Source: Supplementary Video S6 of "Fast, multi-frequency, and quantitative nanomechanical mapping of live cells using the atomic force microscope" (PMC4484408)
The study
The authors develop an atomic force microscopy (AFM) method that scans live cells with an oscillating cantilever, using its mean deflection as feedback, and converts the signals into maps of local mechanical properties. They apply it to cultured cells, including cells in which the kinase Syk is inhibited.

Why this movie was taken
It is one of six movies following a live MDA-MB-231 human breast cancer cell in culture medium at 37 °C. The cells express Syk-AQL-EGFP, an analog-sensitive Syk blocked by 5 µM 1-NM-PP1; maps were taken at 90 s intervals following inhibitor addition. The single panel is a calculated map of viscous loss modulus (Sneddon cone model), not fluorescence. Colour runs from black through red and yellow to white; no colour bar is shown, but brighter presumably means higher loss modulus. The file has about 14 distinct maps, each repeated over many frames. Maps are built by scanning line by line, so streaks can be scan artefacts. No clock or scale bar is visible; whether the first map precedes the inhibitor is not stated.

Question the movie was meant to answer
Does the map of viscous loss modulus change over time after Syk inhibition, and if so, where and how quickly?

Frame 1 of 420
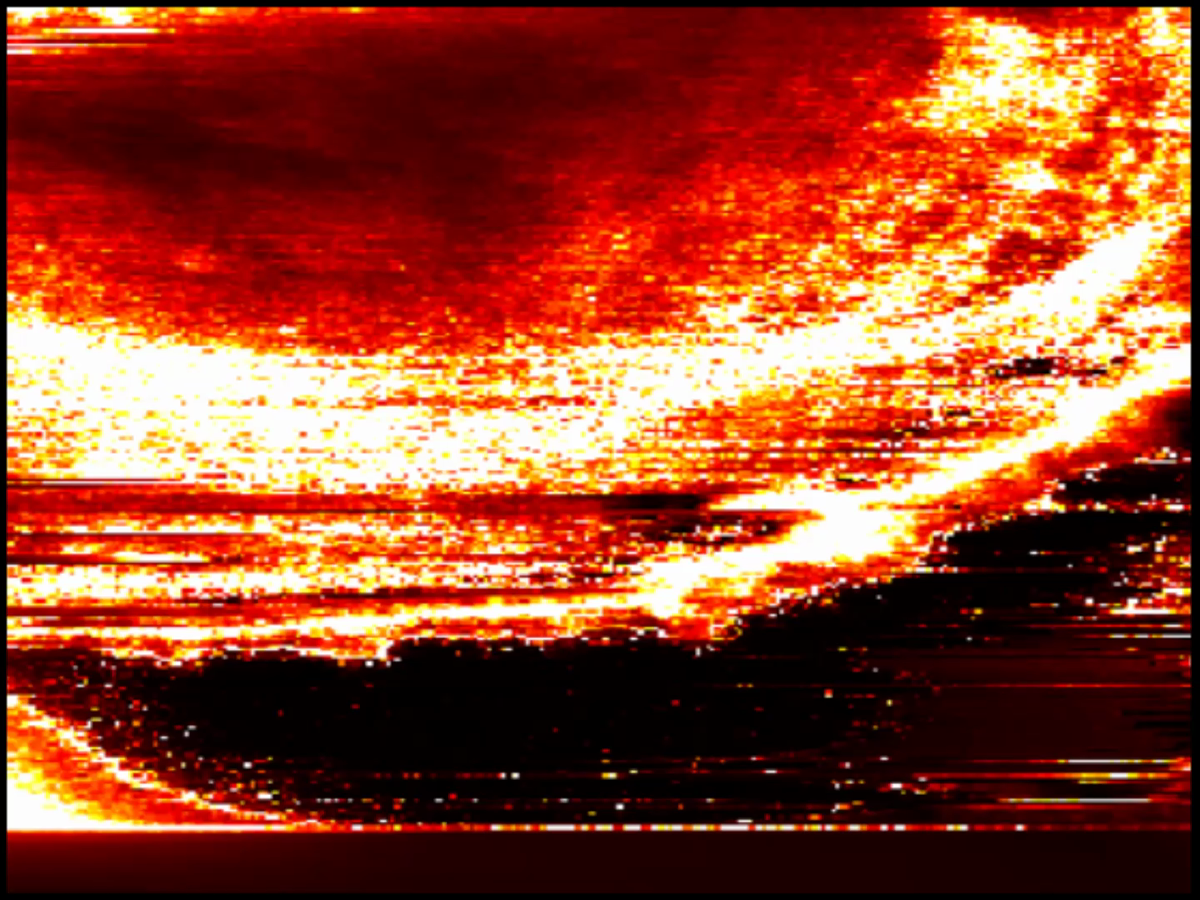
This is part of one living MDA-MB-231 breast cancer cell, mapped by how much energy its cortex and cytoplasm dissipate when the oscillating tip deforms them. Such loss generally comes from actin filaments and their crosslinkers slipping and rebinding, myosin activity, and cytosol squeezing through the cytoskeletal mesh. Syk, a tyrosine kinase, signals to adhesion and cytoskeletal proteins in other work. Here the Syk-AQL version has an ATP pocket that accepts 1-NM-PP1, so the experiment asks whether blocking its catalysis alters this dissipation, where and how fast.

In this first map the cell is already mechanically zoned. A broad region, probably the thick cell body over or near the nucleus, has low loss modulus. Around it the cell flattens into a curved, high-loss band, and a narrower high-loss ridge follows its outer margin, consistent with actin-rich cortex or bundles. Thin cytoplasm also lets the tip feel the rigid dish, which can inflate these values, and many are saturated. The near-zero zone beyond the margin is probably bare dish, where the cell model does not apply; the high-loss corner across it may be a neighbouring cell. Streaks within the periphery follow scan lines, so I would not read them as fibres. This map serves as the reference, though it may already follow inhibitor addition.

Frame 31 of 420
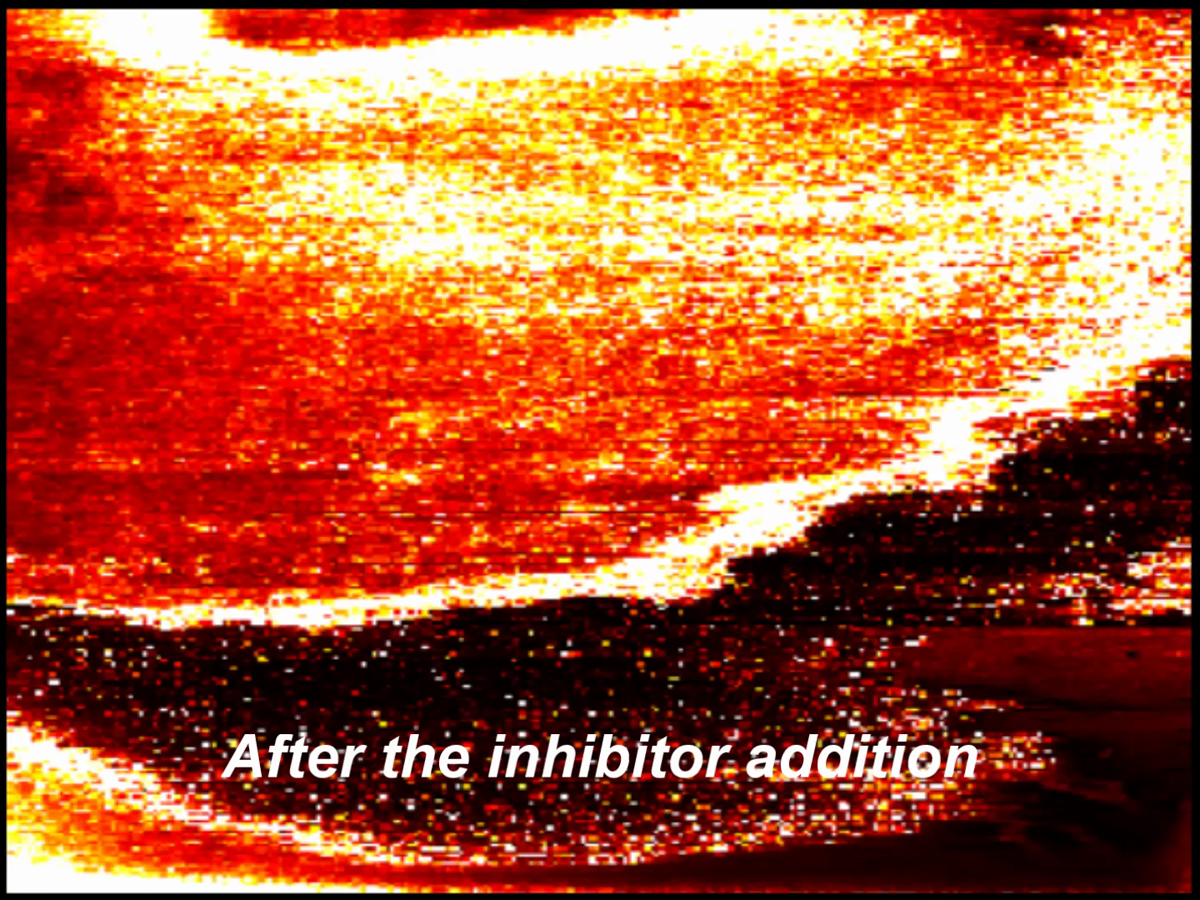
The cell has reorganised mechanically between these maps. The caption now places this one after 1-NM-PP1, so the first map was most likely the untreated baseline.

The broad low-loss cell body has given way to a moderate-to-high-loss zone, while the wide, saturated band around it has fallen to low or intermediate loss. A similar curved band with a low-loss patch behind it now lies far inward. One reading is that the thick cell body shrank or shifted inward, leaving flatter cytoplasm. Another is that blocking Syk changed actin crosslinking and myosin tension, redistributing dissipation; neither is proven without height or actin data.

The narrow marginal ridge persists, so this is not uniform softening. The margin has pulled back slightly and the gap to the probable neighbour has widened, hinting at modest retraction. Extra speckle beyond the margin is noise over dish. The delay between these maps is unclear, and liquid addition itself could disturb the cell.

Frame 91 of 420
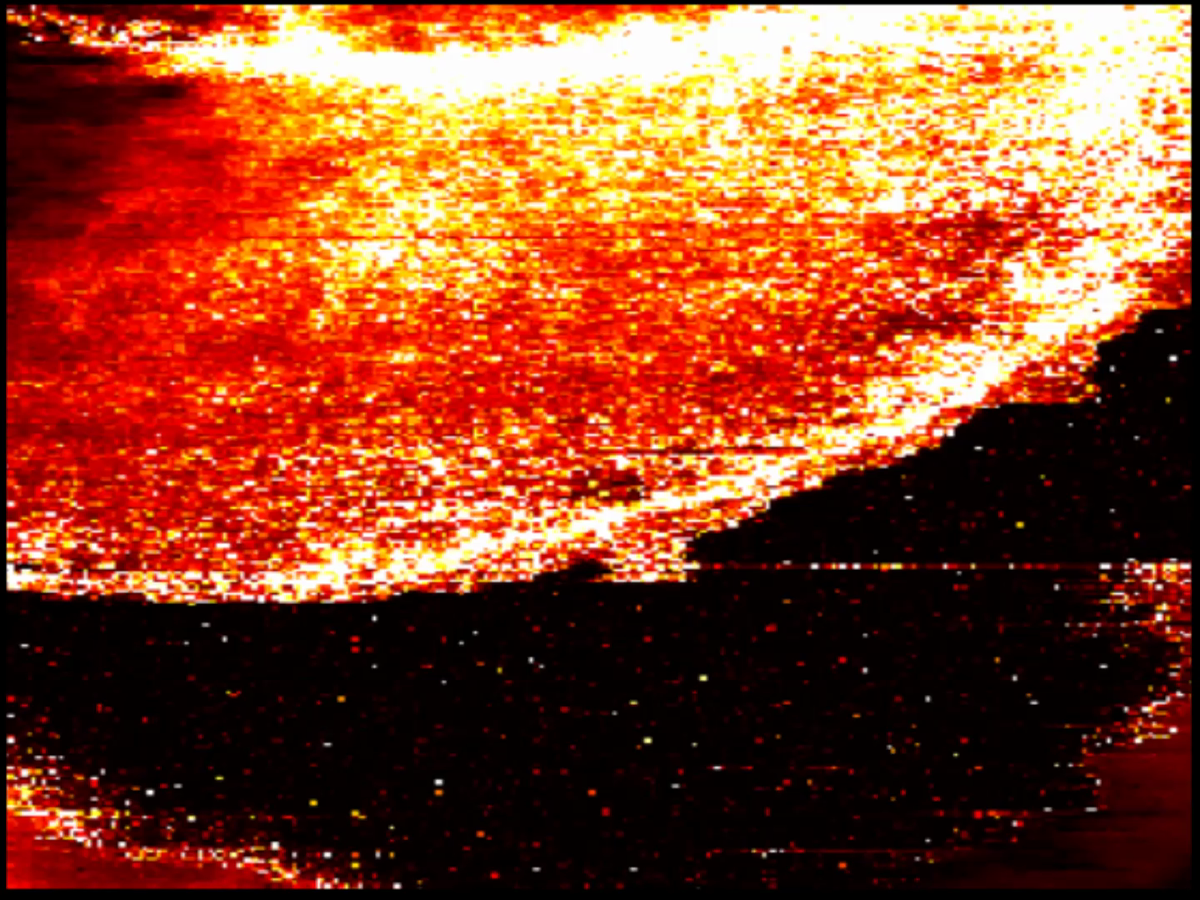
The cell keeps pulling its margin inward over about three minutes (two 90 s map intervals), and its edge dissipation becomes less concentrated. Most of the margin withdraws slightly; the inner high-loss band thickens outward in the first interval and largely returns in the second, so the flat periphery narrows. The probable neighbour's border recedes the opposite way, which simple stage drift would not produce. Both cells share the medium, so both could be responding to 1-NM-PP1 or to the disturbance of adding it; a change in how the tip meets that blurred border is also possible.

The compact marginal ridge broadens into a patchier mix of high and intermediate values, most clearly in the latest map. The companion storage-modulus movie (Video S5) rises sharply in the same strip, so the rim has probably flattened over the dish or gathered actin, rather than thickened or simply loosened. Inward of the periphery, a low-loss patch darkens and spreads, mainly in the first interval, perhaps thick cell body shifting or local softening. The rest of the interior declines modestly, so the response remains regional. Clearing of speckle over the gap probably reflects steadier tip contact.

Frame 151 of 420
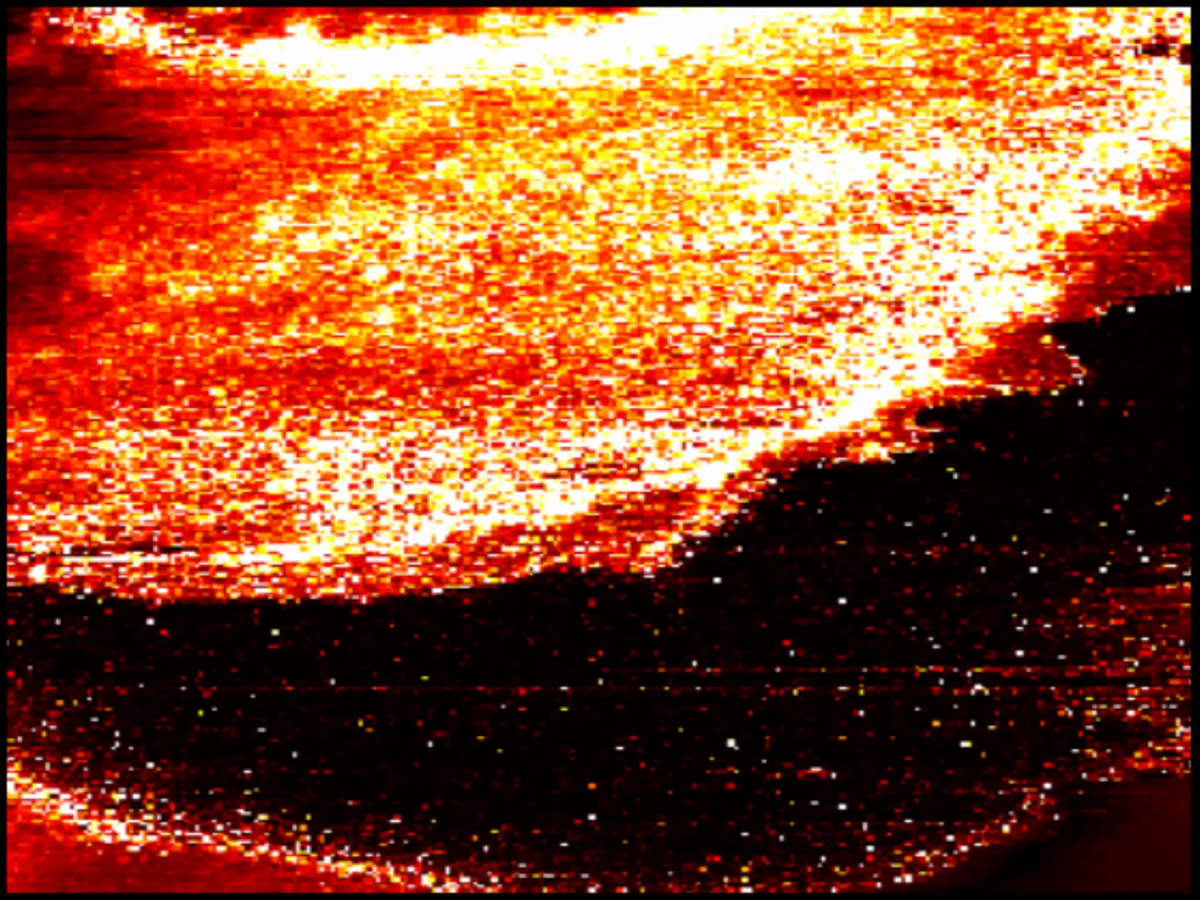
Over these two map intervals (about three minutes), the cell raises its dissipation across much of the interior, then loses most of that rise, while its margin becomes scalloped. Loss modulus climbs through nearly all the cytoplasm in the first map. In the second, the interior gives back more than half of the gain, and only the outer cytoplasm behind the margin keeps it. The low-loss patch shrinks and brightens, mostly in the first map, reversing its earlier spread. The lasting peripheral gain would fit actin and myosin gathering behind the loosening edge, but thinning over the rigid dish could also raise these values.

The margin withdraws unevenly: most of it moves by 1% of the field height or less, probably pinned by adhesions, while one flank caves inward by about 4%. There the high-loss ridge now sits inside a low-to-intermediate-loss fringe, suggesting that the main actin band has parted from the outermost edge. The fringe may be actin-poor, or so thin that the dish dominates its reading.

The neighbour's border recedes in the map where the interior peaks and returns in the next, so its earlier retreat does not look like sustained retraction, and a measurement offset between successive maps could affect both cells.

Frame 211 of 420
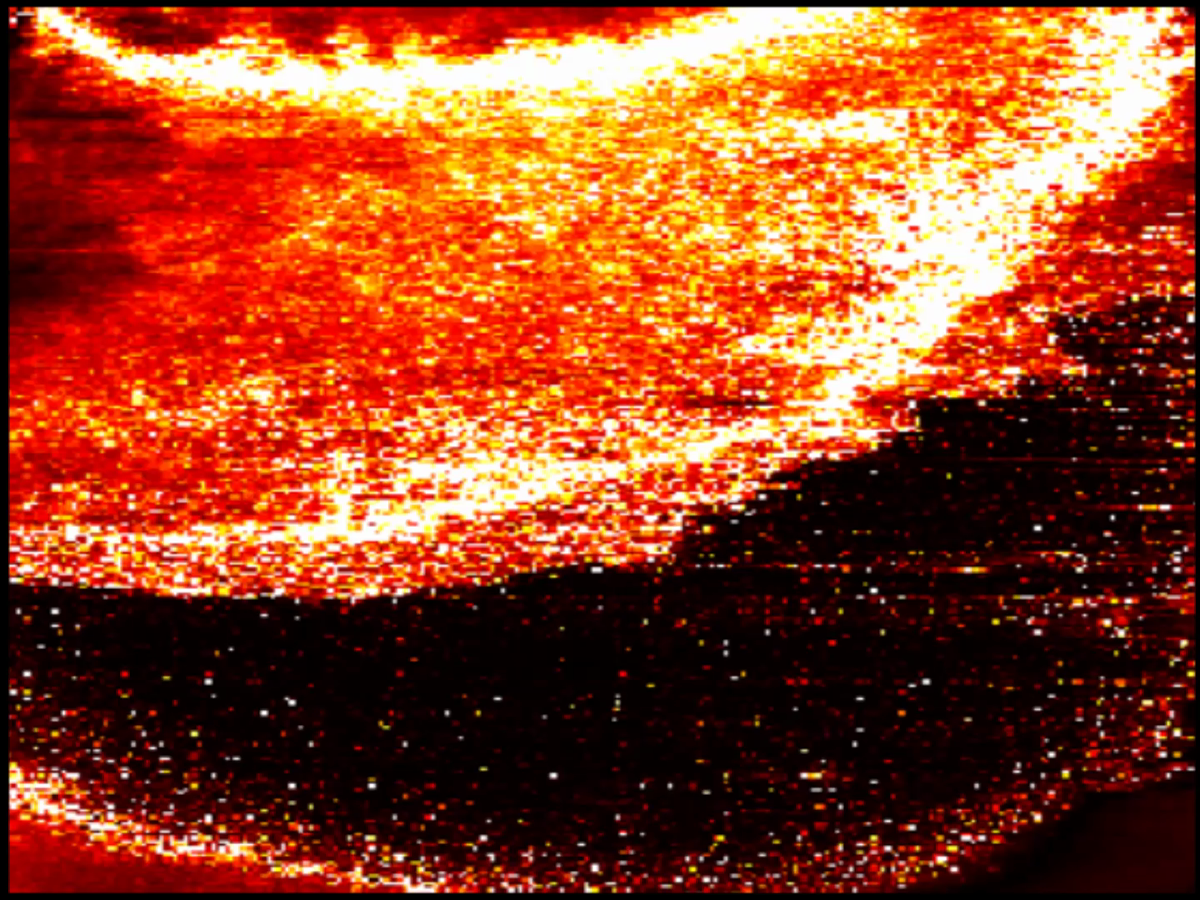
The cell now largely holds its outer edge while its high-loss band keeps moving inward, so the low-to-intermediate-loss fringe widens over these two maps (about three minutes). This supports the earlier idea that the main actin band is parting from the margin: adhesions probably anchor the thin rim while actomyosin behind it contracts or disassembles at its outer side. The fringe becomes more speckled in the latest map, which may be noisy contact on very thin cytoplasm.

The inner high-loss band shifts slightly outward in the first interval, then holds, exposing more low-loss cell body behind it. Since the margin does not move with it, drift alone does not explain this; the thick cell body may be spreading outward.

Between the bands, dissipation falls, mostly in the second interval, and the low-loss patch darkens again, so the earlier interior rise was not sustained. Over the last four intervals much of the interior has gone up, down, slightly up and down again, and the neighbour's border has stepped out and back in time with it. Two separate cells alternating in step with each map points to a measurement offset, such as alternating scan direction, at least as much as to changing cortical tension.

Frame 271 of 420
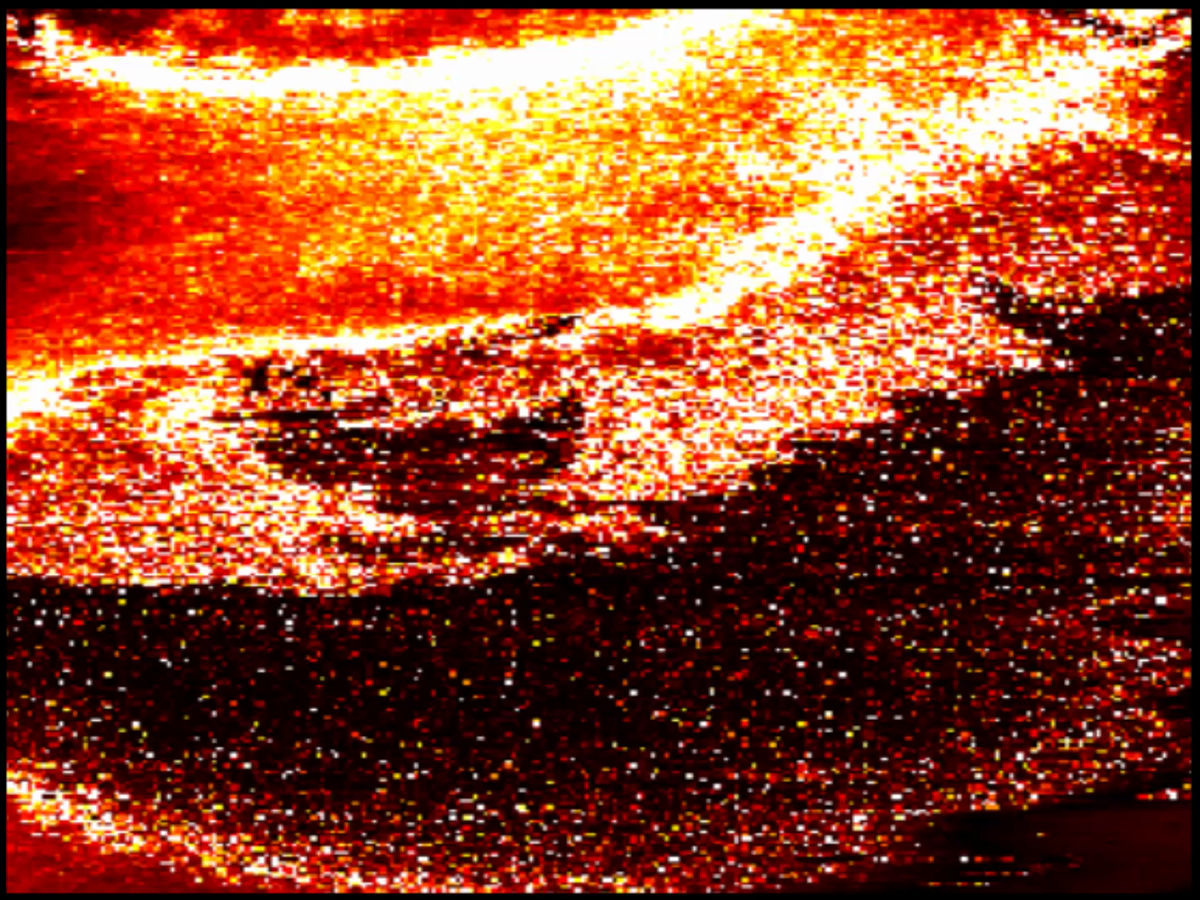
The cell sharply steepens the retreat of its thicker cytoplasm while its outermost rim stays behind. In the first interval a second high-loss band forms inside the marginal ridge on one flank. In the second, the outer ridge breaks up and the inner band sharpens into a thin line farther inward, leaving a much wider, speckled fringe. Actomyosin at the retreating front is probably pulling against cytoplasm still anchored to the dish; whether Syk inhibition drives this remains unproven.

Within that fringe, an area falls nearly to dish-like values in the latest map, with a thin strip of rim still outside it. The companion deflection movie (Video S1) shows a hole at the same site, with fine strands spanning the sheet beside it, so the cytoplasm has probably opened or thinned there to almost nothing while adhesions hold the remnant. Poor tip tracking at a steep new edge could still exaggerate the gap, since parts follow scan lines.

Away from the retreating front, interior loss rises in the first interval and partly falls in the second, continuing the map-to-map alternation shared with the neighbour's border, so it is weak evidence for a cellular fluctuation. The innermost band barely moves.

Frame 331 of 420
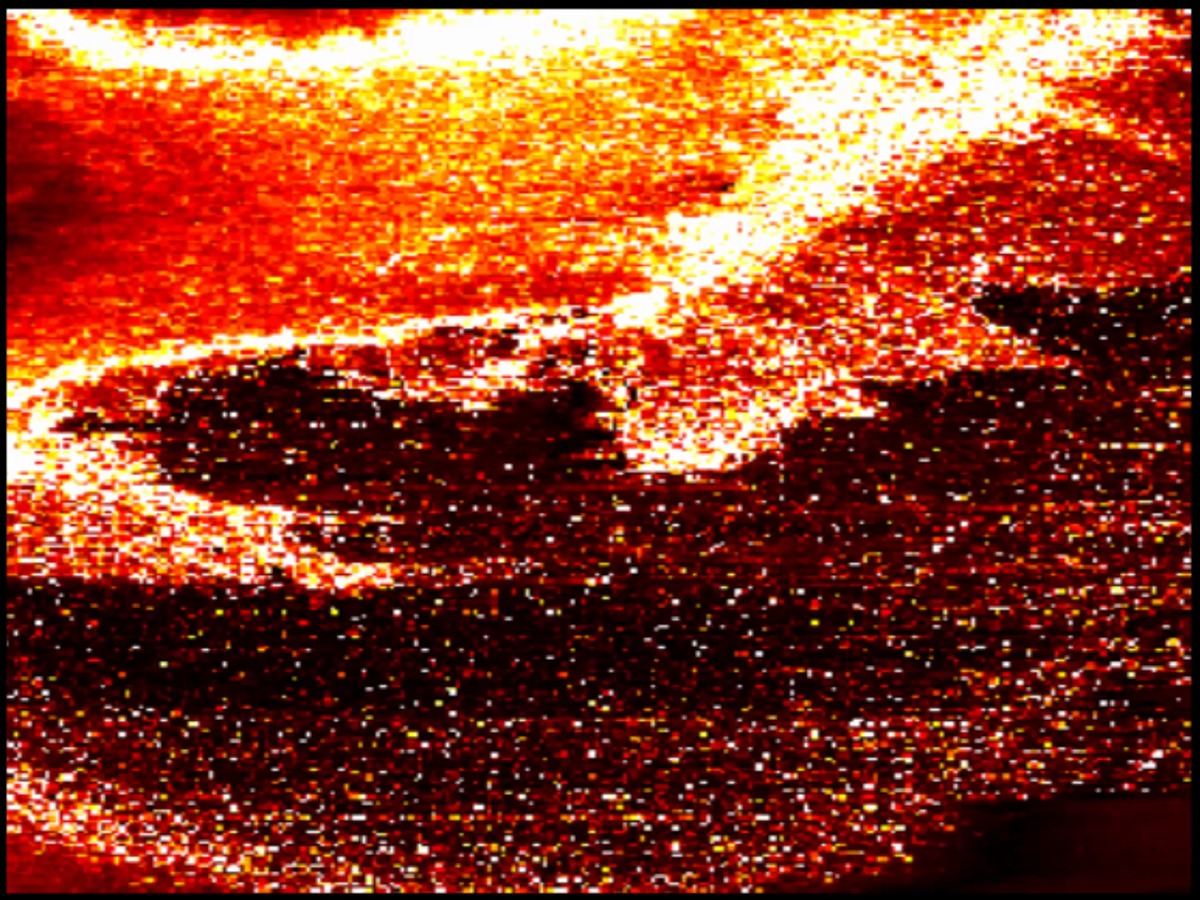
The cell loses the thin sheet on this flank: the opening in its fringe breaks through the outer strip within the first map interval, then lengthens more slowly along the main cell edge in the second. Because the gap persists and grows over three maps, it is probably real clearance from the dish rather than poor tip tracking. Adhesions under the strip likely failed under tension, letting the sheet recoil or tear. A tapering remnant on one side and a lobe on the other remain, presumably still anchored.

The thin high-loss line behind the gap hardly moves, so it now serves as the cell's edge, perhaps a contractile actin cable. Loss modulus falls within the lobe's fringe in the second interval but stays high at its free margin, while the adjoining high-loss band broadens. The innermost band shifts slightly inward. Interior loss rises a little in the first interval and falls in the second, with the neighbour's border again stepping out and back, so the dip need not be cellular; the low-loss patch keeps about the same level but spreads in the second map. Syk's role in the retraction remains unproven.

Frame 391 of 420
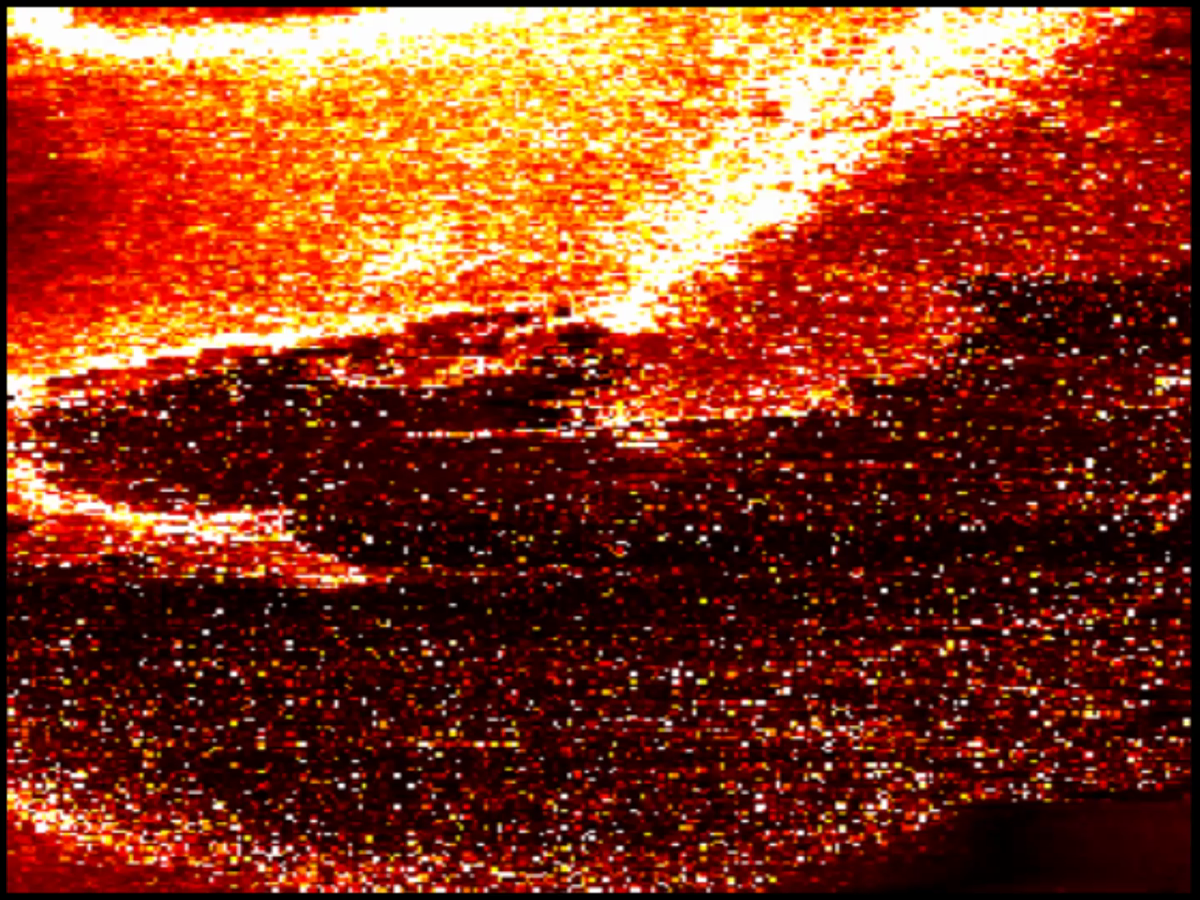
The cell now draws in the lobe that had stayed anchored on this flank, and it does so abruptly. In the first map interval the lobe largely holds its outline while its loss modulus rises. In the second, its tip and one side pull back, its area shrinks by about a fifth, and dissipation falls through most of it, leaving a high-loss line at the free margin. Tension probably built until adhesions failed and the actin network relaxed. The new edge partly follows the scan lines, so the lobe may have given way mid-scan, perhaps with the tip's help.

The tapering remnant narrows mainly from the gap side in the first interval, but its far end stays put, so adhesion there still holds. The thin line marking the main cell edge barely moves, supporting its role as a stable border.

Behind it, loss modulus recovers broadly in the first interval and the low-loss patch shrinks; in the second, most of the interior holds that level and a further rise is confined mainly to cytoplasm beside the inner band. The interior thus returns from its last dip without a clear trend, whereas loss of the thin periphery is progressive. Without a control, Syk inhibition remains only a possible cause.

